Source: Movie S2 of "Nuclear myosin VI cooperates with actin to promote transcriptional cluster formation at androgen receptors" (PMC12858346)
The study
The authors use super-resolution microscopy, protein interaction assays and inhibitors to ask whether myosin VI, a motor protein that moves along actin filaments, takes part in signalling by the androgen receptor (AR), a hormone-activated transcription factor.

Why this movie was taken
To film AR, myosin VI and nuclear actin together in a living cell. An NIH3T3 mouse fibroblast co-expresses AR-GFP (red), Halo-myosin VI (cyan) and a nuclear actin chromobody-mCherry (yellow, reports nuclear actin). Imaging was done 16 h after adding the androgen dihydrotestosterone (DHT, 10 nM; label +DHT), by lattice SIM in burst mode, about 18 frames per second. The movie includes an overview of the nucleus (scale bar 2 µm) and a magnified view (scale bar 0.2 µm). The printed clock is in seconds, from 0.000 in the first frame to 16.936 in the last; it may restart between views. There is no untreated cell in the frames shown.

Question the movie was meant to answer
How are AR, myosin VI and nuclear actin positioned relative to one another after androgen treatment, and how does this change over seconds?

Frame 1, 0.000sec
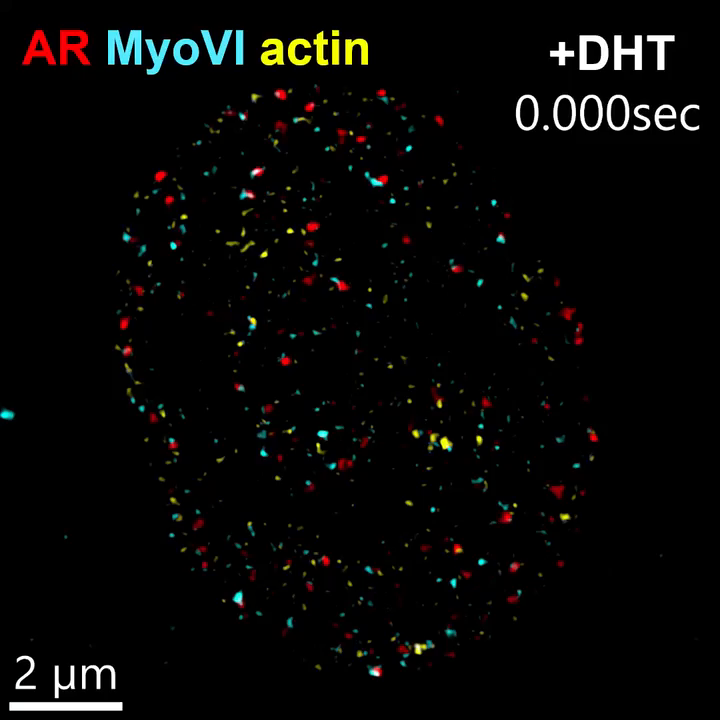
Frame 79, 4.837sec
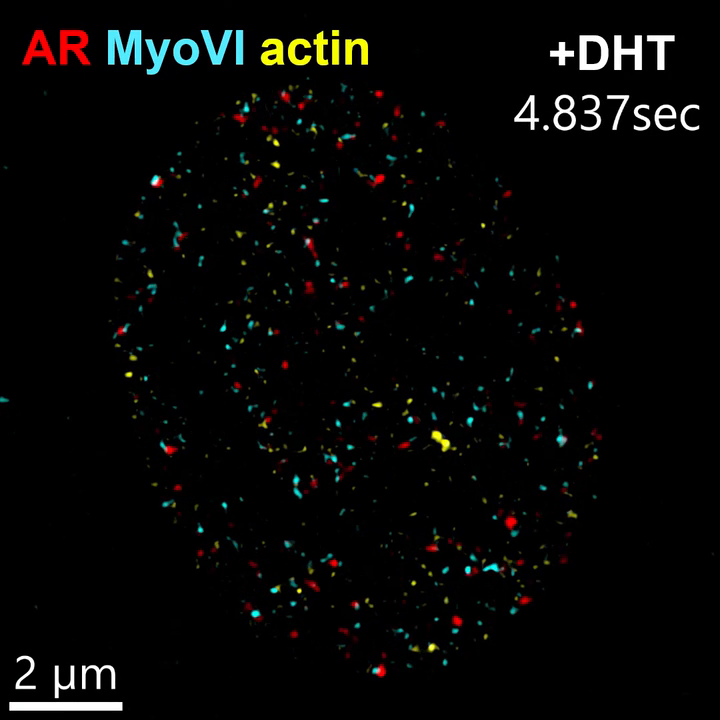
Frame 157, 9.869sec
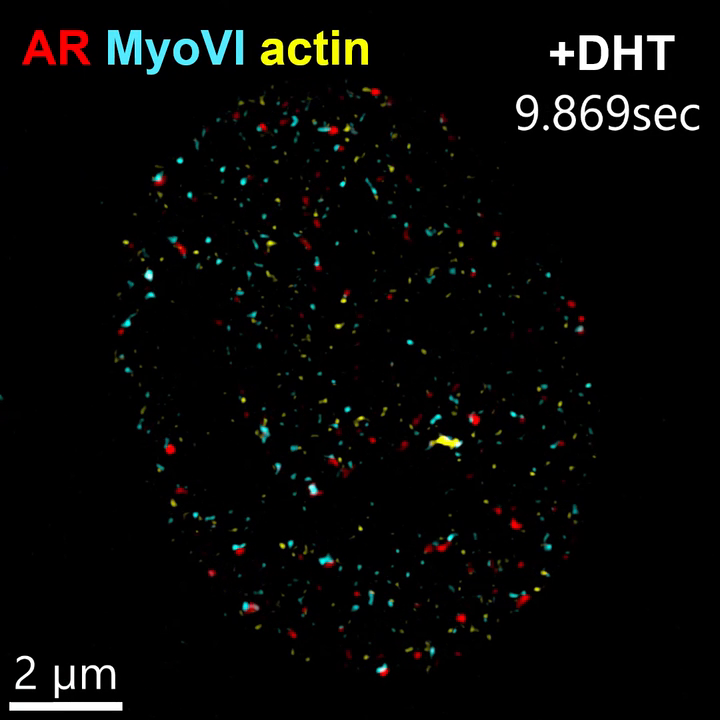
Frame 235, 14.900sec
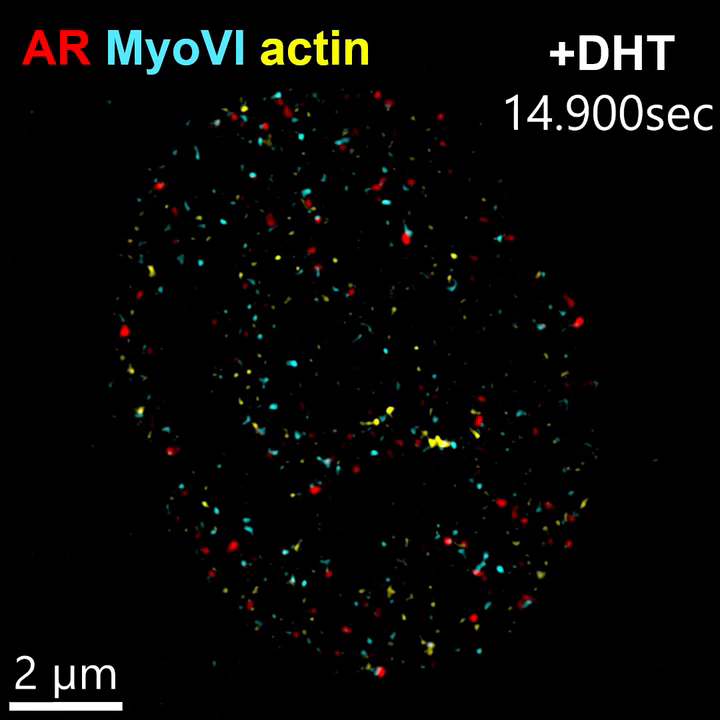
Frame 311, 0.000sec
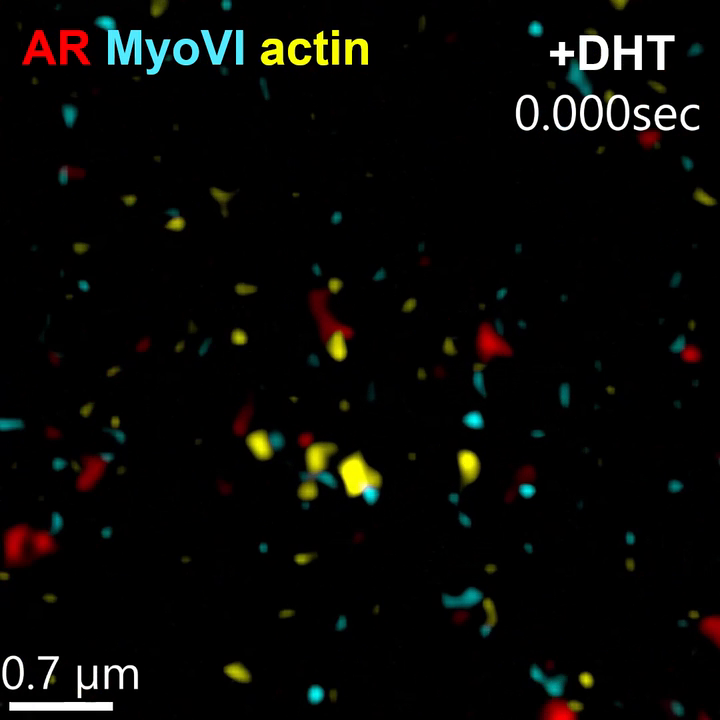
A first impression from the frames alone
AR associates with myosin VI above chance but not with visible actin, so the AR–motor link looks largely independent of assembled actin. Seen: many AR foci overlap or abut motor, and most of these pairs have no actin signal beside them. My earlier count gave about 27% of AR foci with motor within 0.09 µm against 11% after shifting the motor pattern. AR–actin was 6% against 5%, and actin–motor 15% against 10%. Known: myosin VI binds cargo and nuclear partners through its tail as well as actin through its head. Inference: motor may be held at AR sites mainly by tail partners, coactivators or shared chromatin, with filaments optional or too small for the chromobody to reveal. This is unexpected if the motor acts at AR by pulling on filaments.

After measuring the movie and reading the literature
Androgen receptor meets myosin more than visible actin
In two of two filmed nuclei, androgen-receptor spots lie next to myosin VI spots more often than chance; in the single nucleus with labelled actin, whether receptor spots also lie near actin depends on how the overlaid colours are separated, and nothing here tests whether the receptor–motor link needs actin.

Limits first. The decisive tests (raw channels, chromatin mask, untreated cells, motor mutants, actin depolymerisation) cannot be run on these files. Three labels exist in one cell only; Movie 3 is that same nucleus.

What is seen. Receptor and motor foci sit together more often than chance in 2 of 2 cells. In the main movie 26-31% of receptor foci have a motor neighbour within 0.09 µm against 4-5% after local shifts, in 8 of 8 time blocks. Keeping only pure-colour pixels, it is 22% against 9% within 0.15 µm. In Movie 1, after correcting for red carried by cyan, it is 17% against 2%. The strictest versions fail at short range (0.5-0.7x at 0.09 µm in the main movie, 1.2x at 0.15 µm in Movie 1) because they delete overlapping pixels.

Actin is unresolved. In an RGB overlay yellow shares red with AR and green with myosin. Additive unmixing puts AR 2.0-2.4x closer to actin than chance, against the reader. Many foci behind this look like yellow touching cyan, with no red. On pure pixels AR-actin is 6.2% against 5.8% (1.08x, CI 0.86-1.35), and actin is as common at AR without motor as with it, for the reader. A colour-swap control shows this measure can find a real partner drawn in yellow. Simulated composites only partly reproduce the ghosts, so a modest real AR-actin excess remains possible.

What is untested: cause and mechanism. Visible actin is sparse, and dim or short filaments could be missed (inference). Part of the receptor-motor excess persists when the partner is taken 12 s away, so some is shared location. The reader's conclusion of a link independent of assembled actin does not follow. Published evidence leans against tail docking alone: myosin VI without its motor domain does not bring down AR (Fig 2F), and motor inhibition removes the proximity (Fig 2E). Motor dependence still does not prove filament dependence. Tail binding to a nuclear receptor is known for ER.

In print. The source plots AR-myosin contact without a chance level (Fig 3B,C, S2) and shows AR-actin only in chosen regions (Fig 3D). The nearest paper, PMC8924246, reports nuclear myosin VI clusters without actin, still sensitive to latrunculin.

Verdict: the robust half is already in the paper, though without a null; the actin half is one cell, depends on the method, and is of a known kind.

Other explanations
1. Tail docking with filaments optional (first reader). 15%.
For: the cargo-binding domain binds a nuclear receptor (PMC5707354); no AR-actin excess on pure pixels.
Against: in the source paper ΔMotor myosin VI, described as lacking the motor and so retaining the tail, brings down no AR (Fig 2F), and the motor inhibitor TIP abolishes the proximity (Fig 2E). Caveats: TIP also lowers AR and myosin cluster numbers; motor dependence is not filament dependence; in this paper swinholide A was applied to DAAM2/myosin/Pol II, not to AR-myosin.

2. Actin is truly enriched at AR, up to about 2x. 30%, compatible with the best explanation.
For: additive counts, intensity profile and t=0 still; at AR threshold 80 and above the AR-moved composites did not recreate the AR+myosin+actin triples (0/31 and 0/20).
Against: most triples in the montage lack pure red (judged by eye on 24 examples); pure-pixel ratio 1.0-1.1. The CI up to 1.35-1.40 allows a modest excess.

3. Colour-overlay artefact makes the AR-myosin excess. <5%.
For: cyan pixels carry some red.
Against: the pure-pixel excess survives and synthetic nulls do not show it; in Movie 1 nuclear cyan is redder than cytoplasmic cyan (median R/B 0.77 vs 0.34) and the ghost-corrected excess remains.

4. Shared compartment alone. 10%.
For: 24-65% of the excess remains at a 12 s lag.
Against: short shifts already preserve coarse compartments; on additive maps simultaneous clearly exceeds lagged. On pure maps the 1 s lag equals simultaneous (0.219 vs 0.218), which favours stable sites. AR-permissive chromatin at finer scale is not excluded.

5. Bleed-through. Unlikely: GFP and JFX650 are spectrally far apart (established knowledge) and many bright AR foci lack cyan.

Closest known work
Nearest: PMC8924246 (opened, passages). STORM of nuclear myosin VI: some clusters colocalise with actin but "clusters of MVI exist without actin", explained by motor- and CBD-dependent interactions; latrunculin B still lowers myosin VI-Pol II colocalisation. Same: motor clusters without visible actin. Differs: Pol II instead of AR, no three-colour imaging. It shows that missing visible actin does not mean actin independence.

PMC5707354 (opened, passages): cargo-binding domain binds oestrogen receptor through LxxLL; cites earlier evidence for a direct myosin VI-AR link; proposes a two-ended tie via tail and motor-actin. Same: the proposed tail mechanism. Differs: biochemistry, ER.

PMC12858346 (source, opened): AR-myosin contacts and DHT/TIP effects.

PMC10317160 (review, opened, passages): myosin VI affects AR- and ER-regulated genes.

Not opened: the earlier myosin VI-AR paper (ref 34 of PMC5707354) and the DAAM2-AR nuclear actin paper (source ref 27, not found by search).

Left as new: only a chance-corrected comparison of the three pairs in one live nucleus, of which the AR-actin part is method-dependent.

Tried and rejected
Additive unmixing suggested actin gathers where motor and receptor meet: 13.0% of AR with myosin vs 2.0% without. I do not rely on it: a montage of 24 triples mostly shows yellow-cyan mixtures without red, and the effect is absent on pure pixels. Control composites are mixed: moving AR gave 8.1% (5/62) vs 0.9% at threshold 60, which recreates it, but 0/31 and 0/20 at 80 and 120, which does not; moving myosin gave 5/32 at 80. In the real data it shrinks with AR threshold but remains 5.0% vs 1.6% at 120. So ghosts are likely but not proven to explain all of it.

At the lowest threshold all pairs, AR-actin included, looked enriched below 0.05 µm; heavier synthetic compression (quality 60) alone made a similar excess, so it was discarded.

Zoom fields: AR touched myosin 0.289 vs 0.218 and actin 0.127 vs 0.264 by shift in the main movie; 0.505 vs 0.220 and 0.301 vs 0.213 in mmc3 (n=204 and 103 objects). The two disagree on actin, and the fields were chosen by the authors, so no rate was taken.

One script returned nothing and was rerun.

